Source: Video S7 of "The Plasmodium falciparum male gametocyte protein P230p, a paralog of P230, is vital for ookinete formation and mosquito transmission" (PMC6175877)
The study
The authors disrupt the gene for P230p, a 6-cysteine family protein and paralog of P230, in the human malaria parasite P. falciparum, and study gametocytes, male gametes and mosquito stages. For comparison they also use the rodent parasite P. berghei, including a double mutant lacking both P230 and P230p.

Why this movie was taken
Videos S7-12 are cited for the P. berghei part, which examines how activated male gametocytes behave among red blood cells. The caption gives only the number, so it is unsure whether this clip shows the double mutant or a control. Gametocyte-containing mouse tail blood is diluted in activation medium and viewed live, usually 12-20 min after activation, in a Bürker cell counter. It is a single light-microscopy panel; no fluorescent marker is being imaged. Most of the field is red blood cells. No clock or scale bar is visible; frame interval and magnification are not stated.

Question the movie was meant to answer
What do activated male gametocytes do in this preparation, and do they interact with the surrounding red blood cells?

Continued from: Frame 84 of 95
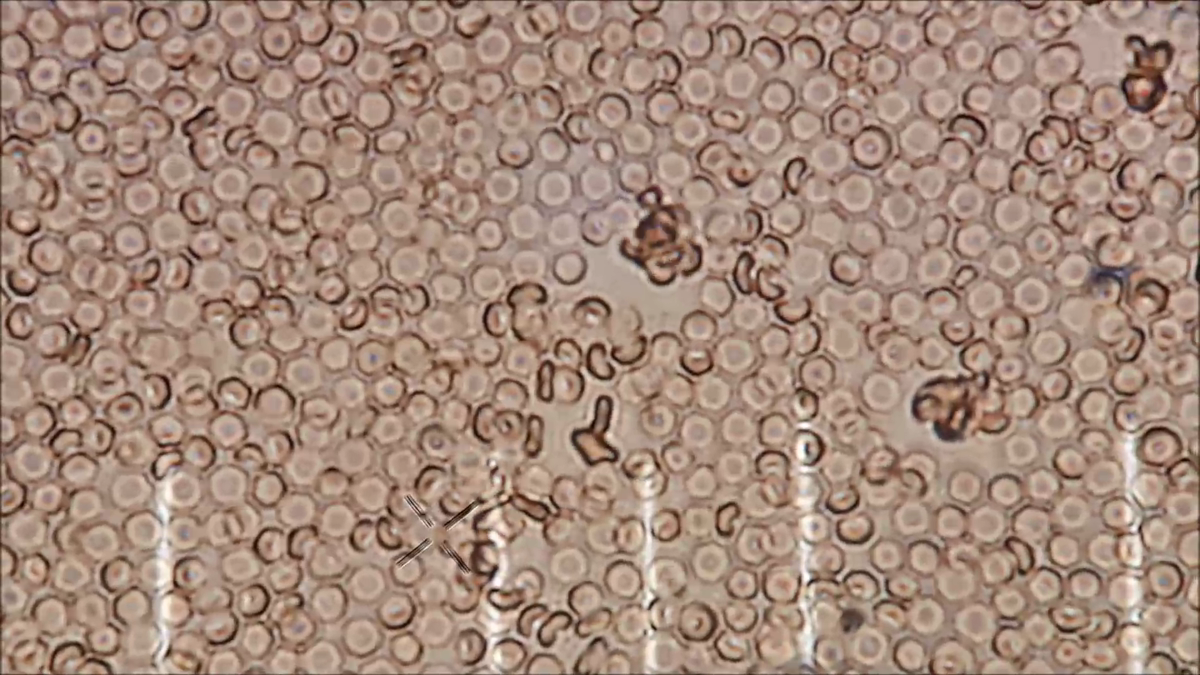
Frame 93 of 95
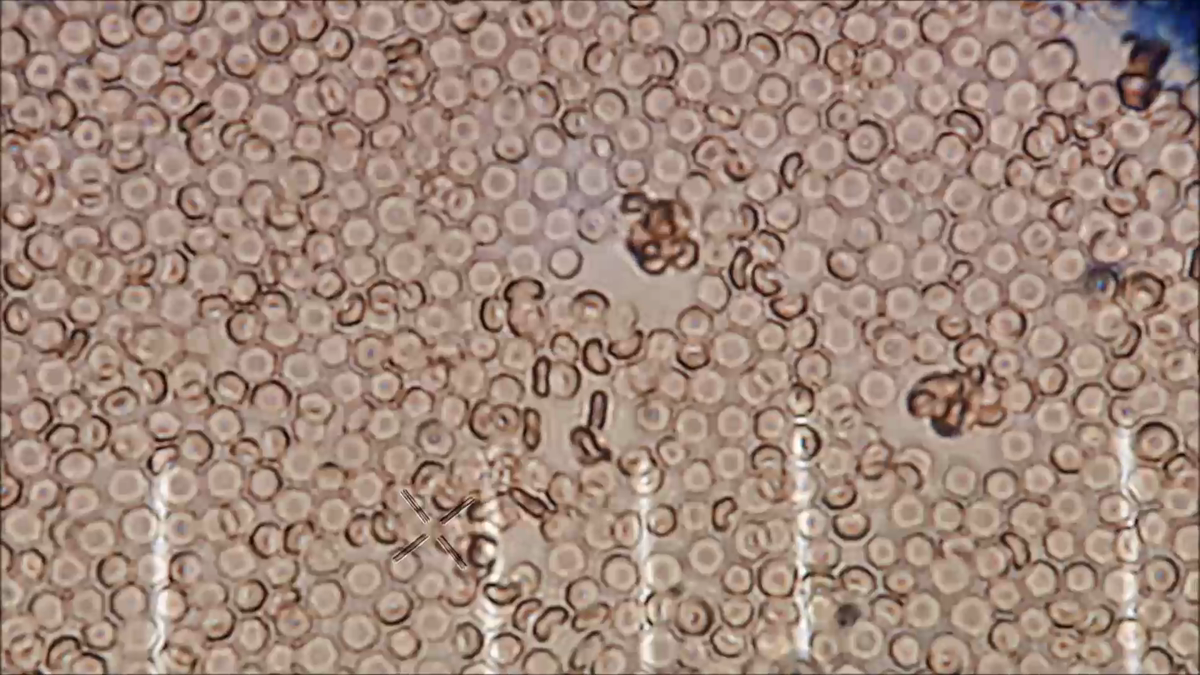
The small group below the central clump unfolds slowly: its angular block narrows, then opens into a curved, folded profile beside a dark oval one, with the slim rod still standing against them. The base may therefore be two red cells, or one strongly folded cell. The rod is about the size of a free edge-on red cell nearby. Probably a gamete, now moving its load weakly, has tipped the cells edge-on without breaking their contacts.

In the central clump, which stays as active as before, the small ring at the top enlarges, pales and turns into a hooked lobe, as a red cell changing its tilt would. Below, several rounded cells regroup. The right-hand clump reshapes modestly; a dark blur at the edge of the imaged field, probably an optical shadow, makes the upper-edge clump's arms unreadable.

Their neighbours stay put, and no release is clear. Probably these males, whatever their genotype, still hold red cells. That alone says little about P230: males lacking it bind red cells poorly in P. falciparum, but P. berghei males lacking it still formed exflagellation centres and instead failed to attach to females (PMC2851734).

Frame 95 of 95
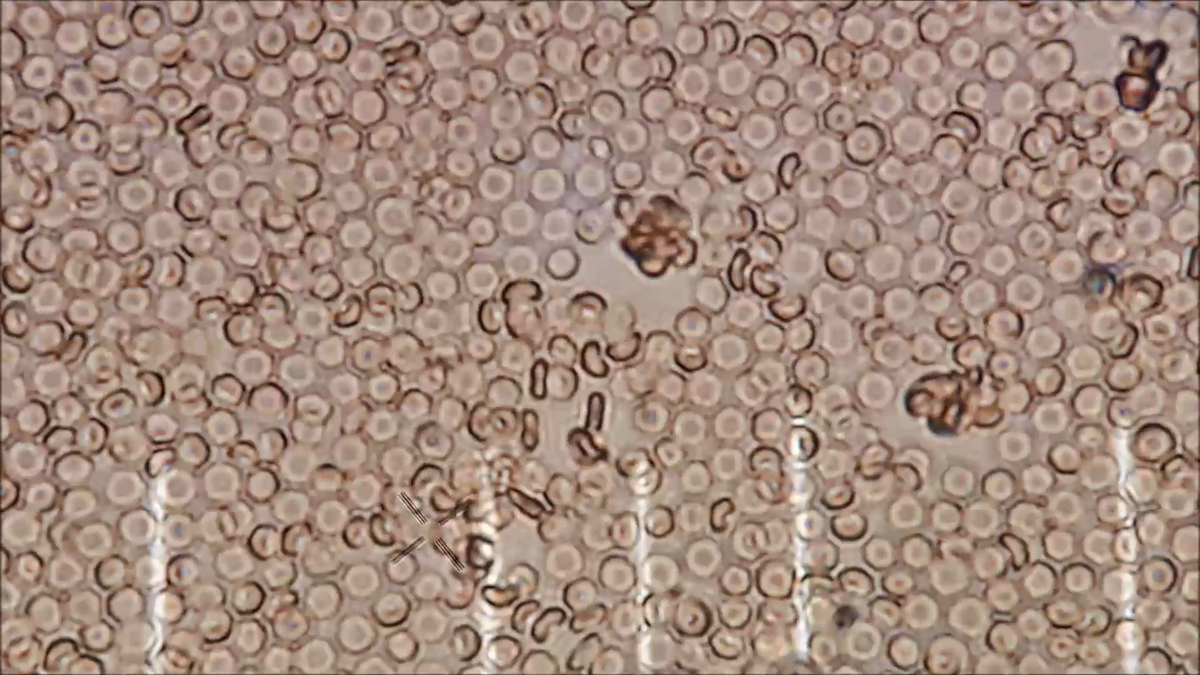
The central clump is still being worked at the end of the clip, and it still holds together. Its hooked lobe stays open at first, then closes to an upright oval beside the core as the upper part blurs and pales and the lower cells regroup. The blurring probably means those cells were tipped out of the focal plane. The small group below it, by contrast, is almost still over these last frames: its folded base and rod keep their pose, changing hardly more than the free cells around them. Its gamete may have stopped or be pausing; the interval is too short to tell.

The upper-edge clump is readable again, with its two arms above a dark base, so it kept its form while partly obscured. The right-hand clump barely changes beyond a slight shift shared by the whole field. The cell-free gap beside the grid line persists.

The clip therefore shows red cells held and locally worked in clumps without clear release, and free cells displaced at one site. Beating gametes remain the best explanation, but no flagellum is resolved, and neither the genotype nor fertilising ability can be read from this.

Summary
Activated *P. berghei* males are known to replicate their genome three times, assemble eight axonemes and release motile gametes (PMC10719364), which in wild type bind neighbouring red cells into exflagellation centres. Here, such centres had probably already formed by frame 1: tight red cell clumps, some bordered by clear space, sat within a settled layer. The red cells of the central clump turned against one another throughout, while the free cells around it kept their places. The small group below it, about two or three red cells, changed from a round cell with a crescent-shaped partner (frame 1) to a dark, twisted mass (frame 31), a block with a projecting lobe (frame 50) and a wedge with a rod (frame 72). Its motion then fell by about half and was almost gone by frames 93-95. The upper-edge clump moved modestly and the right-hand clump least. Beside a dark mass on the chamber's grid line, a flat red cell slid about one cell diameter, mostly after frame 13, and left a gap. Beating gametes tethered to red cells probably drove the clump motion. The main clumps showed no clear recruitment or release.

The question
The movie answers partly. Red cells are held in clumps and moved by local, changing forces. The nearly fixed arrangement of cells around the main clumps argues against flow, and the continual rearrangement against passive agglutination alone. Activated males attached to red cells are therefore the likely cause. The five companion clips (Videos S8-S12) also contain clumps moving more than their surroundings; if the double mutant is among these six clips, its males probably still hold red cells. That would fit earlier work, in which *P. berghei* males lacking P230 formed centres about as often as wild type (72-90% against 76-92%, PMC2851734). However, no flagellum, emerging gamete or contact site is resolved, the clumps' formation precedes the clip, and red cells sticking to one another could contribute. The genotype of this clip is uncertain, and fertilising ability cannot be read from it; in the earlier work P230-less males bound red cells yet hardly attached to females.

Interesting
First, the central and right-hand clumps cover similar areas, yet the central one changes at least twice as much from frame to frame. Load alone therefore does not set activity; the number of gametes still beating, or the centre's age, may. The difference is clear, its cause a guess; high-speed imaging with labelled gametes counted in each centre could test it.

Second, the small group's rod keeps its length from about frame 64 to frame 95 while its base twists and unfolds, and its motion fades although the cells stay together. This suggests lasting, hinge-like contacts that outlive strong beating. I am moderately sure of the hinging but not of what forms it, and the stillness may be a pause; longer recordings with labelled gamete and red cell membranes, and optical-tweezer pulling, could locate and measure the contacts.

Third, free red cells are displaced only beside the grid line. A partly hidden gamete or centre may be drawing or pushing them, but some move away from the dark mass and the line obscures it, so confidence is low. Filming unlined areas from the moment of activation, with labelled red cells, would show whether this is how a centre gathers its cells.

